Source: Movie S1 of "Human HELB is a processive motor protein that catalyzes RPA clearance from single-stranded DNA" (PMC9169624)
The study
The authors use purified proteins, in bulk and single-molecule assays, to characterise human HELB and how it interacts with Replication Protein A (RPA), the main eukaryotic protein that coats single-stranded DNA (ssDNA). There are no cells in this movie.

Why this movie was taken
To image both proteins directly on one DNA molecule. An ssDNA made from lambda-phage DNA is held horizontally between two optically trapped 4.38-µm beads, at the left and right edges of the frame, at 18 pN. It was first coated with human RPA labelled with MB543 (15 nM; green), then moved to a channel with 5 nM biotinylated HELB on quantum dots (blue), 2 mM ATP and no free RPA. Some HELB may be unlabelled and invisible. Frames are two-dimensional confocal scans with both colours merged; flow is off during acquisition. Pixel size 50 nm; scale bar 2 µm. The legend gives 5 fps, which may be playback speed; no clock is printed and many frames are repeats.

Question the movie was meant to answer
How do the HELB and RPA signals on the ssDNA behave over time when ATP is present?

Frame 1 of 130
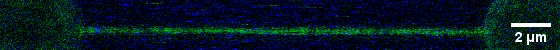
A single strand of lambda DNA, about 20 µm long here, is stretched between two beads and sheathed in RPA, as ssDNA is in cells during replication and repair. RPA grips ssDNA through several OB-fold domains, covering roughly 30 nucleotides per heterotrimer in other work, so a full coat would need well over a thousand molecules. Individual domains can let go and rebind, which lets RPA slide or give way while staying tightly bound overall. HELB is a superfamily 1 helicase known to interact with RPA and to use ATP to move along ssDNA 5′ to 3′. The experiment asks whether HELB is blocked by this coat, travels through it, pushes it or strips it off. With no free RPA, any lost RPA cannot be replaced from solution, although bleaching would also dim its label.

At this first time point the coat is essentially continuous: MB543-RPA signal runs from bead to bead, somewhat uneven but, at this noise level, with no clear bare gap. HELB's quantum-dot signal is mostly scattered through the surrounding solution, with one faint concentration on the strand close to one bead, probably an early-bound HELB. One frame cannot show whether it is moving, and unlabelled HELB may already be bound elsewhere.

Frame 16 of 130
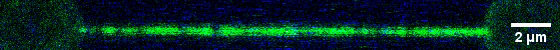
The RPA coat is starting to break up into stretches. Gaps are clearest in the few micrometres next to the bead where HELB first appeared, and another narrow one partway toward mid-strand is present at two successive time points, so it is unlikely to be noise alone. Bleaching should dim the coat broadly rather than open local gaps, so RPA has probably left these sites or slid aside, and some gaps may be the work of unlabelled HELB.

The faint HELB signal creeps toward the nearby bead, by about 0.3 µm before it sinks into the background, and a gap opens about where it began. That would fit a motor that leaves cleared ssDNA behind it, but the signal is too weak to establish directed movement. By the end, new HELB signals stand out on the strand, one near mid-strand and a fainter one well beyond it, both within still-coated stretches, so HELB can probably load onto RPA-covered ssDNA.

The remaining MB543-RPA roughly doubles in brightness along the whole strand in a single step. With no free RPA to bind, and no matching rise in the glow of the beads or of HELB in solution, this is most likely a change in focus, not recoating, so intensity cannot be used here to count RPA.

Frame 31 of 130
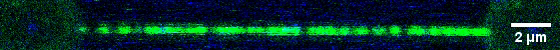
The RPA coat keeps breaking up, and the gaps are no longer concentrated near one bead. Breaks now also divide the other half of the strand into short patches, although the last few micrometres there remain almost continuous. Several gaps persist over successive time points, which local RPA loss or sliding explains better than bleaching. One early, shallow gap fills in while its flanking stretches merge. Without free RPA, this suggests that bound RPA can slide along the ssDNA, though the brighter signal may help hide a narrow gap.

HELB near mid-strand is now clear and advances at each time point, by about 0.35 µm in all, toward the bead where HELB first appeared. That regular, one-way shift is what a translocating motor should give. It travels within a stretch that still carries RPA, so it does not visibly strip every RPA it passes. A gap opens behind that stretch, and a second, fainter HELB signal lies close to the stretch's trailing edge, where it could be pushing or dislodging RPA. The fainter HELB farther toward the other bead shifts the same way by about 0.4 µm, and another HELB signal has appeared about a fifth of the way along. Other gaps have no clear HELB signal, so unlabelled HELB or RPA leaving by itself could have made them.

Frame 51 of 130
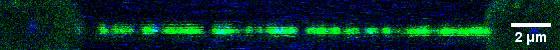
HELB now looks more like a moving motor, and the RPA coat opens behind it. Three HELB-associated signals, one roughly a fifth of the way along the strand, one near mid-strand and a fainter one beyond it, each shift about 0.3–0.5 µm over successive time points toward the bead where HELB first appeared. That is the direction suggested for the earliest HELB signal, as expected if one-way motors share a strand of fixed polarity. Several RPA edges and the far end stay put, so drift of the whole strand is an unlikely cause. A fourth, bright HELB signal appears within an RPA stretch about a third of the way along and has not yet moved clearly.

The HELB nearest that bead starts within a continuous RPA stretch. A gap then opens behind it, while the RPA patch ahead shortens. HELB is probably pushing RPA together, dislodging it, or both. Beyond mid-strand, two small RPA patches shift the same way, one with HELB signal on it, which favours pushing. A patch just bead-ward of mid-strand HELB shrinks and dims, and the faint patch beside the bead nearly disappears, probably RPA loss, though bleaching may contribute.

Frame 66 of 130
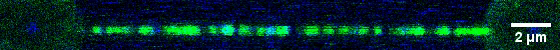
HELB is still acting as a directional motor, most clearly mid-strand, where two HELB signals now advance in the same RPA stretch toward the bead where HELB first appeared. The brighter leading one moves by roughly 0.4 µm. The fainter one sits on the stretch's trailing edge, which retreats steadily by about 0.4 µm. The bare gap behind it roughly doubles to 0.8 µm, while the next RPA patch's facing edge stays put, so local clearing explains this better than drift. The stretch stays bright as it moves, which suggests that part of the RPA is pushed along rather than lost.

Several small RPA patches beyond mid-strand shift the same way by 0.2–0.5 µm. A faint HELB signal travels with some of them, while others show none, consistent with unlabelled motors. Near the far bead, the last near-continuous RPA breaks, and the gap persists. Nearby patches also thin, probably through RPA loss as well as bleaching.

One HELB does not follow the rule. The bright signal about a third of the way along moves about 0.25 µm the other way, away from the bead the rest approach, while its RPA patch narrows to a compact spot. A 5′ to 3′ motor should not reverse on one strand, so this is probably passive: a HELB that has stopped translocating and slips, or is carried with RPA or DNA rearranging around it.

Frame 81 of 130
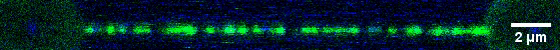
The RPA coat is now being rearranged mainly by small patches travelling along the strand, still toward the bead where HELB first appeared. The clearest push is near that bead: an RPA patch crosses bare ssDNA by about 0.4 µm with little change in length, and a HELB signal rides on its trailing edge all the way. Beyond mid-strand, one patch advances by a similar distance and closes up on the RPA ahead, so several short patches become nearly continuous. A filled gap with no free RPA in solution supports bound RPA being pushed together. Another piece separates from the trailing RPA and moves off with HELB signal at its rear for most of the way, leaving a widening gap behind it. Between them, an RPA patch moves about 0.2 µm and fades until faint HELB signal is comparatively prominent, suggesting RPA loss there, although bleaching could contribute.

Near mid-strand, the leading HELB advances about 0.3 µm and a bare gap opens just behind it, splitting the stretch it had been travelling in. The trailing RPA edge retreats only about 0.2 µm, so the rear HELB is falling behind. The HELB a third of the way along shifts another 0.2 µm in the opposite direction, strengthening the case that it is not translocating like the rest. The last patch beside the far bead holds its place, arguing against whole-strand drift.

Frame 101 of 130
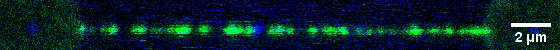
HELB near mid-strand now behaves most clearly like a motor pushing into RPA. Its signal advances about 0.35 µm toward the bead where HELB first appeared, and the RPA patch just ahead moves with it until it joins the RPA around the HELB a third of the way along. That HELB, which had been slipping toward the oncoming patch, shifts less than 0.2 µm more and dims. RPA is probably being crowded between the two helicases. The mid-strand HELB stands out on bare ssDNA; its brightness fluctuates from one time point to the next, which fits quantum-dot blinking better than a lasting arrival of more HELB.

Just behind it, a small RPA piece splits from its neighbour, crosses bare ssDNA by about 0.5 µm and merges with the patch ahead, opening a gap in its wake. It carries no clear HELB signal, so an unlabelled motor is likely. Nearest the bead being approached, the HELB-driven RPA patch reaches the bead's edge. In the far half, two faint patches travel 0.5–0.7 µm the same way and thin, which fits some RPA being lost as it is pushed, though bleaching may contribute. The compact patch between these and the far bead holds still, so the strand as a whole is not drifting.

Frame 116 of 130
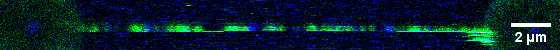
HELB was still pushing and clearing RPA when the ssDNA apparently broke or came off a bead, ending the stretched state the assay depends on. Before that, mid-strand HELB creeps about 0.3 µm farther in the established direction. The RPA just ahead shortens from its HELB-facing side while its front edge holds, consistent with crowding or loss, and the patch behind follows by a similar distance. Near the bead HELB is heading toward, a small RPA patch fades until HELB signal is comparatively prominent. In the far half, a HELB signal appears abruptly in a cleared gap and becomes as bright as the mid-strand one, so HELB has either landed on bare ssDNA or its quantum dot has switched back on.

The break falls within a single scan: the lines recorded first still show the patchy coat, while later ones show almost nothing along the strand, only bright, streaky RPA signal with some HELB-channel signal beside the far bead. The strand probably failed near the opposite bead and recoiled, carrying its proteins along. This sudden collapse is not HELB translocation or RPA stripping; photodamage or attachment failure under tension is likely.

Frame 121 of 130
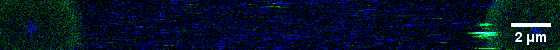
The ssDNA is now slack and tethered by one end, so it can no longer report on HELB movement. No RPA-coated strand remains between the beads, while bright RPA signal mixed with HELB-channel signal persists within about 1 µm of the far bead. This first complete scan after the failure supports a break at or near the opposite bead, where no comparable remnant is left. Without the 18 pN pull, flexible ssDNA recoils into a compact coil. The signal appears as separate streaks on different scan lines, probably because the tethered coil is jostled by thermal motion faster than the scan can image it.

RPA and HELB evidently stayed with the DNA as it recoiled, so much of the remaining RPA was still firmly bound despite the earlier clearing. The brightness here reflects molecules crowded together, not new binding. HELB may still be using ATP on the coil, but its position along the strand cannot be resolved.

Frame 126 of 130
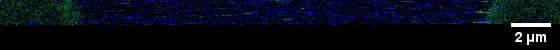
Nothing new can be learned about HELB or RPA here, because the last scan stops about halfway, near the level where the strand had been held. The blank part was never imaged, so the missing bright RPA signal beside the far bead does not mean the coil fell off or lost its proteins. Most of that signal lay at or below the cutoff in the previous scan. Weak RPA and HELB-channel signal at the far bead's edge, close to the last recorded lines, fits a coil still tethered and fluctuating there, but is too faint to confirm it.

The recorded half shows no stretched strand, only scattered HELB-channel signal between the beads, mostly quantum dots in solution. The evidence about HELB therefore ends with the break: before it, HELB and RPA patches moved one way with ATP present, apart from one HELB that slipped backward, while gaps opened behind them. If HELB moves 5′ to 3′, as bulk assays indicate [PMC13404968], the bead it approached probably holds the 3′ end.

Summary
RPA coats ssDNA tightly, yet can slide or come off. HELB is an ATP-driven motor that tracks along the same strand. No clock is shown, so times are frame numbers. At frame 1 the RPA coat ran almost continuously between the beads, with one faint HELB signal near one bead. Gaps had opened by frame 16, first near that bead, and by frame 31 they divided most of the strand. From about frame 16, HELB near mid-strand advanced toward that same bead at a nearly constant pace, about 2 µm by frame 111, and other HELB signals and RPA edges shifted the same way with bare ssDNA widening behind them. From 66 to 116, RPA patches travelled, merged, thinned or faded, some with HELB riding on their trailing edge. One HELB, a third of the way along, instead moved about 0.6 µm backward between frames 46 and 101. During the scan at frame 116 the strand failed, probably at or near the bead HELB was approaching. It recoiled to the far bead with RPA and HELB still attached (frame 121). The last scan is incomplete.

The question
Partly answered. With ATP, nearly all HELB signals moved steadily in one direction, and RPA edges and patches moved with or ahead of them, leaving growing gaps behind (frames 16–116). Stationary patches, strand ends and bead edges argue against whole-strand drift. The simplest reading is that HELB translocates on RPA-coated ssDNA, pushing RPA and removing some of it. Bare stretches grew from roughly a tenth of the strand at frame 36 to about four tenths at 111, while total RPA signal fell by about a third. Removal is still less certain than pushing, because bleaching, clipped brightness and the brightness jump at frame 16 prevent counting RPA. In related assays HELB cleared RPA at about 86 nucleotides per second, as fast as it moved on bare ssDNA, and RPA signal fell about six times faster than by unbinding and bleaching alone [PMC13404968]. This movie has no time base, so its speed cannot be compared. Many gaps lack visible HELB, and there is no ATP-free or HELB-free comparison, so the movie cannot by itself show that ATP or HELB causes all the clearing. Frames after the break add nothing on translocation.

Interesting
1. The HELB a third of the way along moved against the others while its RPA patch narrowed, and RPA from behind later joined it (frames 46–101). The reversal is clear, its cause is not. An inactive HELB could slip or be carried with RPA, or local stretch could change as flanking ssDNA is cleared. HELB's proposed second ssDNA-binding site, thought to let it reel in loops [PMC13404968], is another possibility, though bead spacing did not visibly change here. Test with ATPase-dead and loop-deficient HELB while tracking bead distance.

2. RPA patches moved in HELB's direction without visible HELB, and one crossed bare ssDNA before merging (frames 66–101). Another made a similar crossing with HELB on its trailing edge (frames 61–101), so unlabelled HELB is likely. I am confident of the movement, less so of the driver. Test with RPA alone, ATPase-dead HELB, no ATP, and more completely labelled HELB.

3. Some patches kept their brightness as they moved, while others faded (frames 66–116), and the mid-strand HELB first travelled within a coated stretch, then left bare ssDNA behind it (from about frame 81). Pushing, passing and stripping may compete, perhaps depending on how many HELBs act together or how RPA is engaged. This is tentative because bleaching contributes. Test with bleaching-calibrated RPA counting, lower laser power and RPA mutants that bind HELB poorly.

